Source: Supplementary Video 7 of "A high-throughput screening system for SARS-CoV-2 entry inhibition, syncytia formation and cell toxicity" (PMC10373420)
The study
The authors build a human reporter cell line (SiHa, cervical cancer) for testing compounds against VSV-eGFP-SARS-CoV-2, a replicating vesicular stomatitis virus that carries the SARS-CoV-2 Spike protein and encodes EGFP. Infection, cell fusion (syncytia) and toxicity can be read together.

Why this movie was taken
It belongs to a set comparing uninfected cells, infected control cells and infected cells given different natural products. Here virus was pre-mixed for 1 h with Didemnin B (about 0.19 µM by the text), put on the cells for 1 h, then replaced with fresh medium. Confocal, 20X objective with 2X zoom. Panels: top left blue, ACE2-Cerulean (the virus receptor, at the membrane); top right green, EGFP (infection); bottom left red, H2B-mCherry (nuclei; condensed or fragmented nuclei are scored as toxicity); bottom right, merge. One frame per hour, 22 frames; imaging began 4 h post-infection. The printed clock runs from about 0 to 21 h, apparently from the start of imaging (the caption says 4 to 24 h post-infection). Scale bar 50 µm.

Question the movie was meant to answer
With Didemnin B, do cells become infected or fuse into multinucleate cells, and if so when, and what happens to their nuclei?

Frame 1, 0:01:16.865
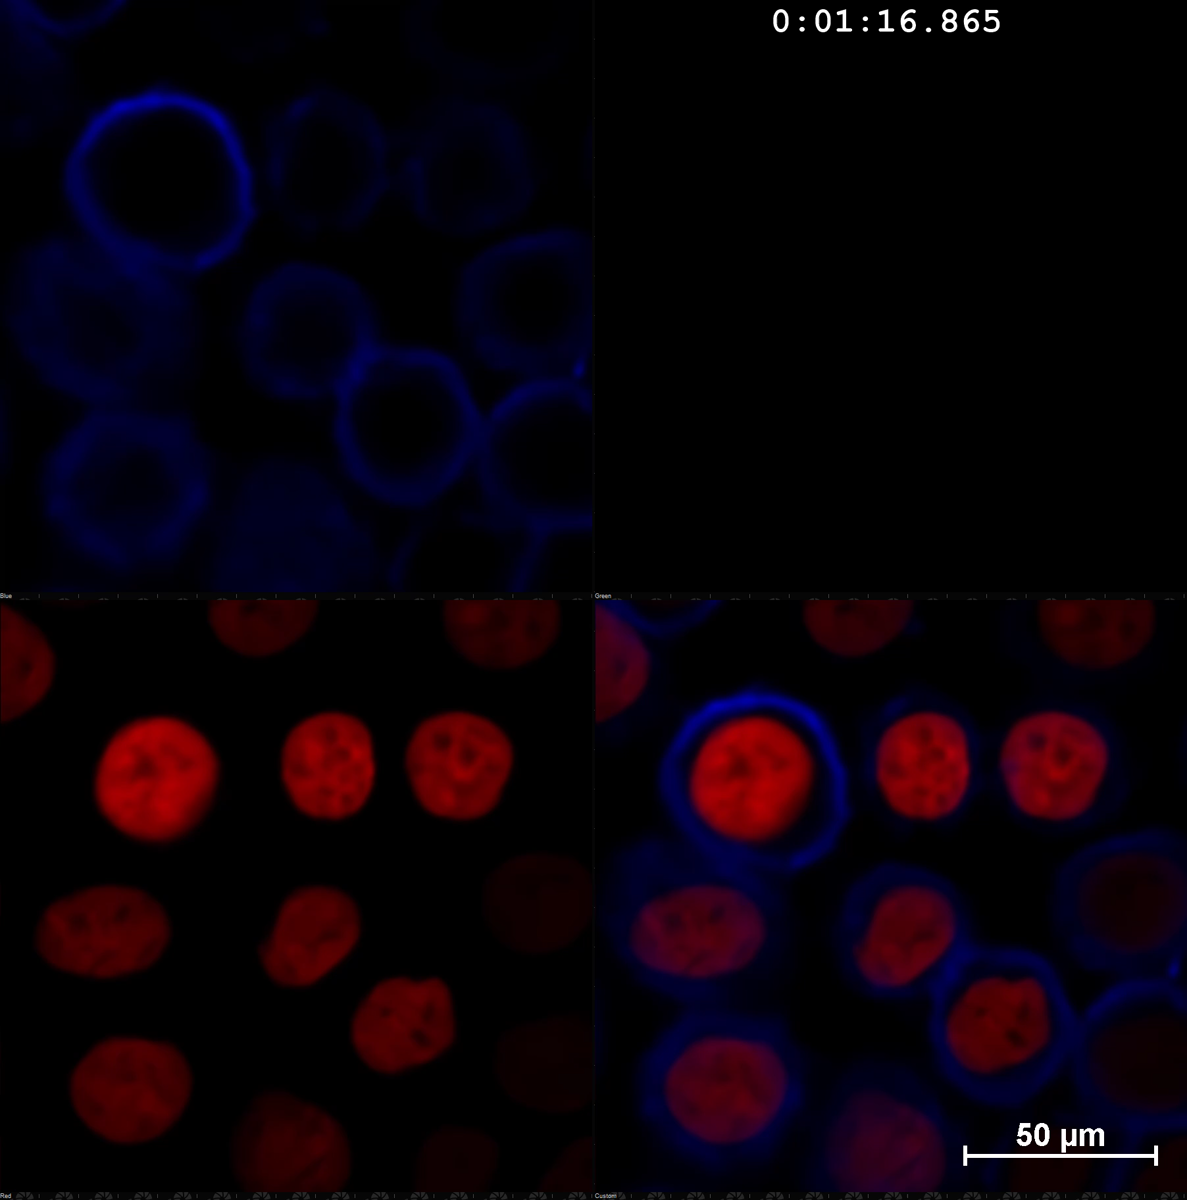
These SiHa cells carry both halves of an infection and fusion assay. ACE2-Cerulean gives the virus a receptor at the cell surface, and H2B-mCherry marks chromatin so that each cell's nuclei can be counted and their health judged. Spike on the VSV particle binds ACE2 and drives membrane fusion. The viral polymerase then transcribes the genome, and host ribosomes translate the mRNAs, including EGFP. Newly made Spike that reaches the surface can fuse a cell with ACE2-bearing neighbours into a syncytium. Didemnin B is known from other work to bind the elongation factor eEF1A and stall translation, so it could silence EGFP and Spike even where virus has entered; EGFP alone cannot separate that from blocked entry. The drug was washed out, so the film also tests whether its effect lasts.

About 4 h after infection, no cell shows detectable EGFP, though this is early enough that infected cells might not yet have made enough. ACE2 outlines separate, rounded cells, at very different levels, so susceptibility may vary. Each cell whose outline is clear holds one interphase nucleus, with dark holes that are probably nucleoli and no condensation or fragmentation. Fusion and nuclear toxicity are therefore not evident at the start.

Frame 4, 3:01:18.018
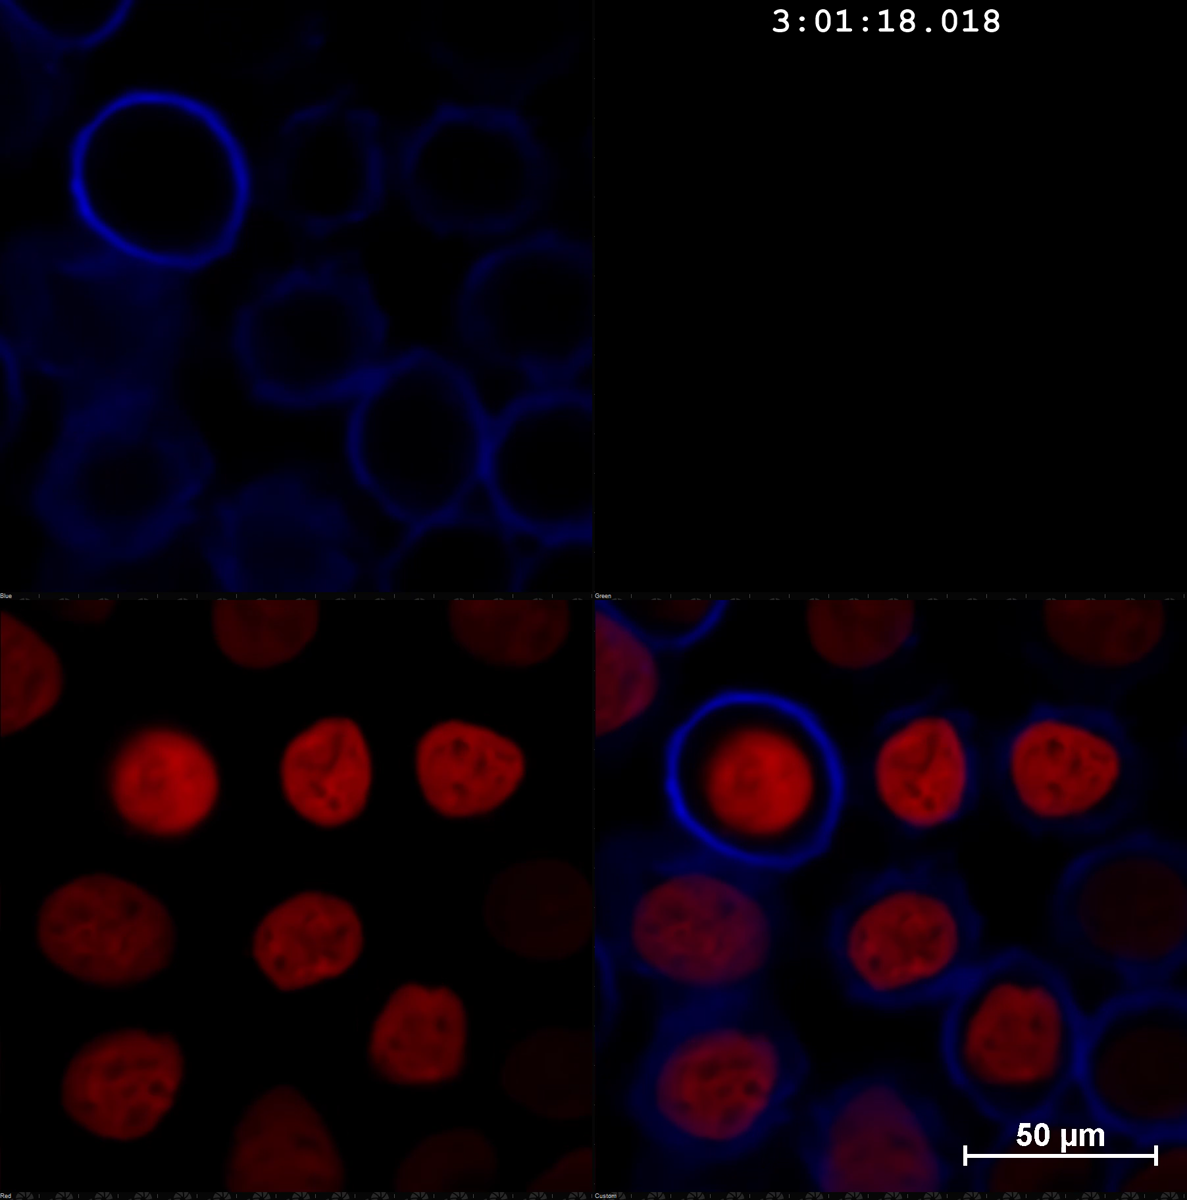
The infection programme still yields no detectable EGFP at about 7 h post-infection. The silence does not yet say much: in the untreated infected control of the same set, only two cells show a trace from about 5 h, and at 7 h they are still barely above background. Either little virus entered, or Didemnin B still stalls translation after washout. Low dose or late onset in these few cells is also possible.

The cells remain alive-looking and separate: ACE2 borders persist between touching neighbours, and no nuclei gather in a shared cytoplasm. That persistence does not show that translation continues, because ACE2 and especially H2B, already made, can last for hours. Nuclei turn and change outline slightly, probably from ordinary cytoskeletal forces, while most retain nucleolus-like holes. In the cell richest in ACE2, the nuclear profile becomes smaller and smoother, but its blurred edge and lack of brightening suggest a section nearer the nuclear cap rather than condensation.

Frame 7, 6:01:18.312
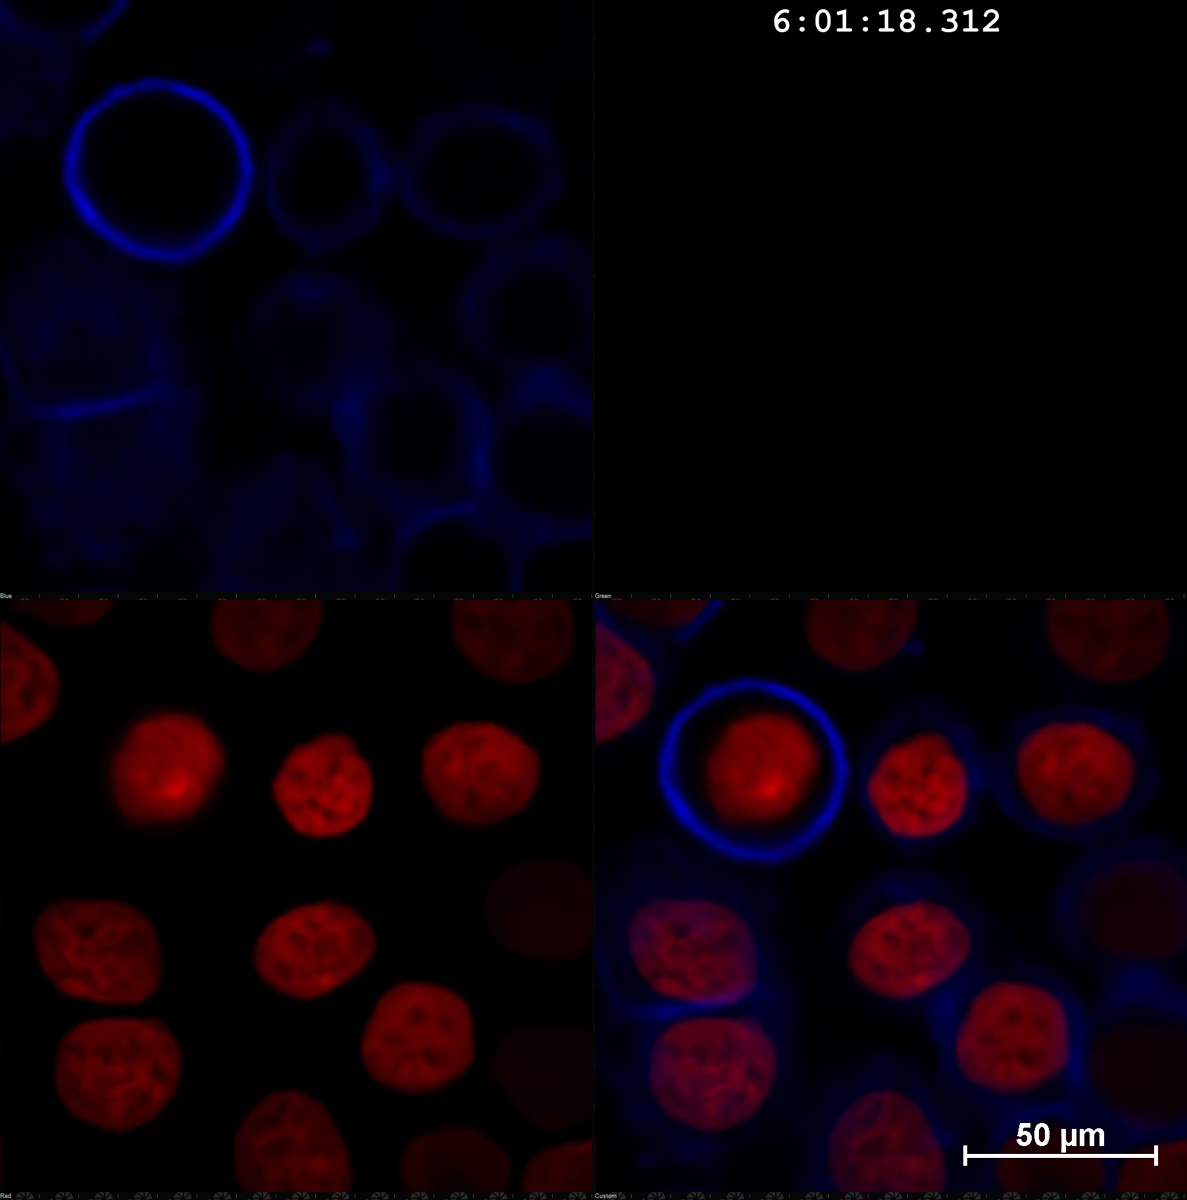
Infection still produces no detectable EGFP at about 10 h post-infection, even in the cell richest in ACE2, so late onset becomes a weaker explanation. A shortage of receptor cannot explain that cell's silence. Blocked entry and stalled translation both still fit, as does its simply having met no infectious particle.

Below it, two neighbours press closer, and their nuclei approach until only a few micrometres separate them. This could be mistaken for early fusion, but ACE2 marks a straight border between the nuclei, faint at first and sharp by the end. Two apposed membranes probably make that line, so this looks like ordinary cell contact with the cytoplasms still separate; fusion should open the border.

Chromatin shows no collapse. The ACE2-rich cell's nucleus regains internal texture and does not keep shrinking, supporting a change of optical section over condensation. Its new off-centre bright patch could be a local fold or denser chromatin, and is not by itself toxicity. No cell divides, though so few cells say little about cycle arrest.

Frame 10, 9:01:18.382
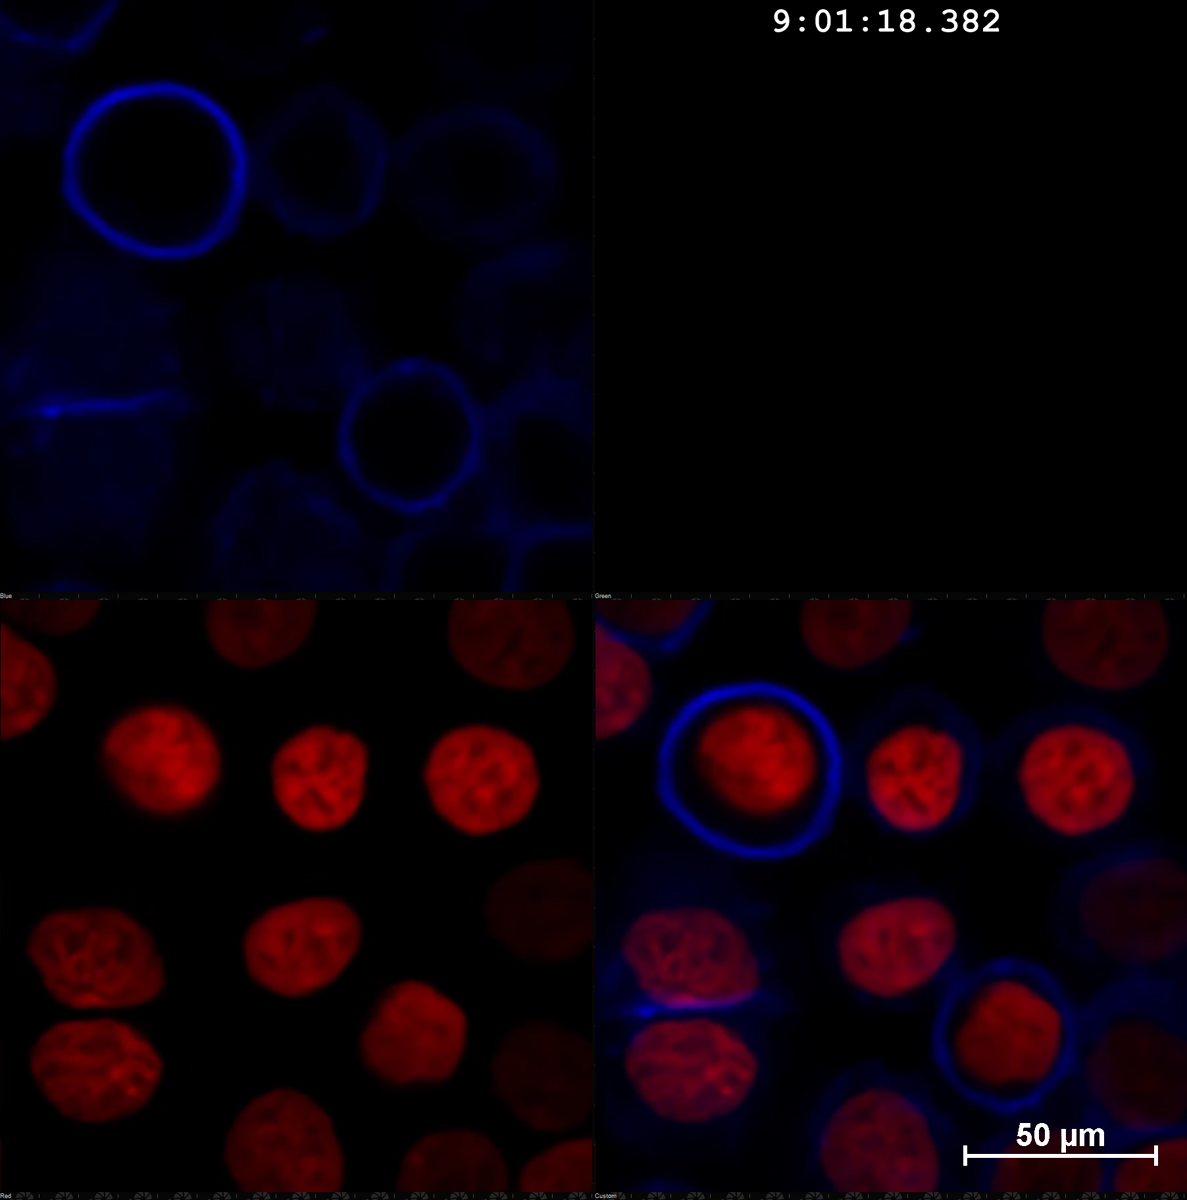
One cell now pulls away from its neighbours and rounds up. Its ACE2 border changes from an angular outline shared with adjoining cells to a complete, nearly circular ring, a shape probably set by cortical tension as adhesion loosens. This could be early detachment under drug stress or preparation for mitosis, but no chromosomes condense. Its nucleus becomes slightly smaller and smoother, and the nucleolus-like holes largely vanish. Nucleolar loss is possible, but as the cell rounds its nucleus may also rise, so that the section cuts a different level. It deserves watching as a toxicity candidate, not scoring as one.

At about 13 h post-infection there is still no EGFP, making simple delay less likely without separating blocked entry from stalled translation. The two pressed neighbours keep an ACE2 border between their nuclei, so fusion still has no support. In the ACE2-rich cell, the bright chromatin patch disperses, arguing against progressive condensation there.

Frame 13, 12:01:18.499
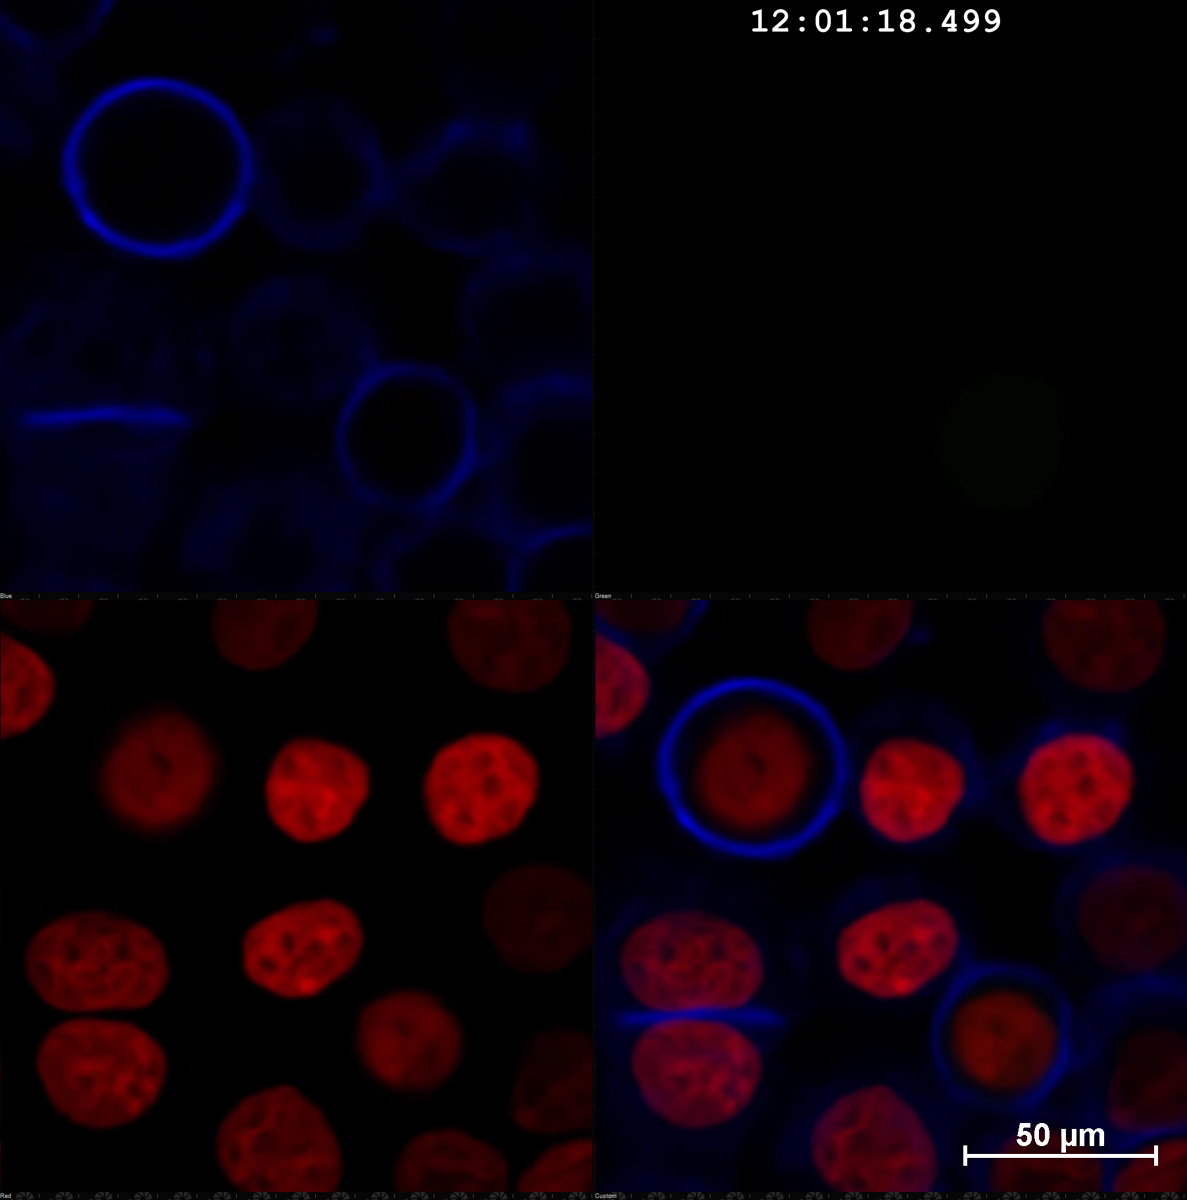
Viral gene expression now becomes detectable in one cell, the one that rounded up earlier. Very faint EGFP emerges there from about 14 h post-infection and by 16 h fills the area inside its ACE2 ring, overlapping the nucleus, as a small, freely diffusing protein would. If it keeps rising, which would argue against stress autofluorescence, virus has entered and ribosomes are translating its mRNA, so neither entry nor translation is fully blocked here. The untreated infected control shows its first trace at about 5 h, so this cell starts some nine hours later. Such a late, weak start could reflect residual Didemnin B, few genomes, or later infection by virus from outside the field. Rounding preceded visible EGFP by about two hours, and VSV matrix protein alone can round cells (PMC4474437), so virus joins drug stress as a possible cause of the rounding.

This cell's ACE2 ring stays closed around one dimmer nucleus that still shows small holes, without fusion or fragmentation. The ACE2-rich cell stays EGFP-negative; its nucleus dims without shrinking, probably a focus shift. The pressed neighbours keep their border.

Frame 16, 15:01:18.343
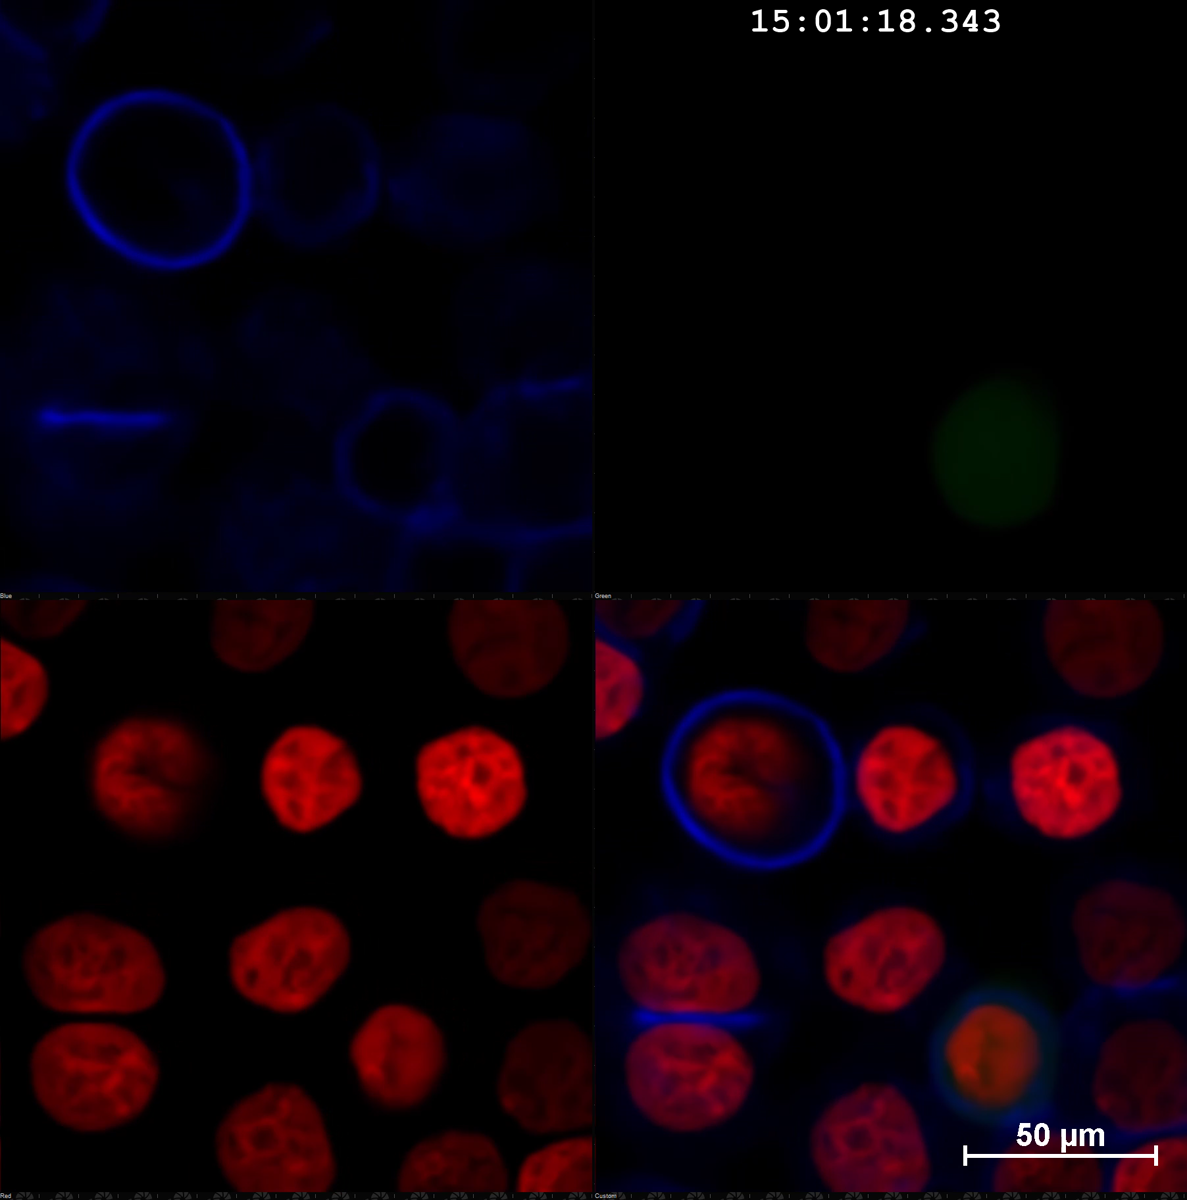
The virus is now clearly expressing its genes in the rounded cell. EGFP rises at each hourly step, about fivefold from 16 to 19 h post-infection, making stress autofluorescence unlikely. Entry has therefore succeeded here and ribosomes are translating viral mRNA, so any remaining Didemnin B block in this cell is at most partial.

EGFP also serves as a tracer for cytoplasmic mixing: it stays within this one cell despite close neighbours, so no detectable fusion has opened it to them. Its ACE2 ring dims, narrows and looks less complete, while the EGFP-filled area does not shrink with it. Receptor loss through Spike binding or viral host shutoff is possible, but a changed cell shape or section fits at least as well, since other borders also change. Its nuclear profile contracts by more than a quarter at 18 h, then partly recovers by 19 h. Chromatin becomes brighter, and an elongated central hole opens. The hole could be a nucleolus or a fold; nothing has fragmented.

The ACE2-rich cell remains EGFP-negative while its nucleus moves off-centre and turns streaked, with an indented, fading side. Envelope folding or early chromatin condensation could do this; the soft edge also permits an oblique section. The pressed neighbours remain separated.

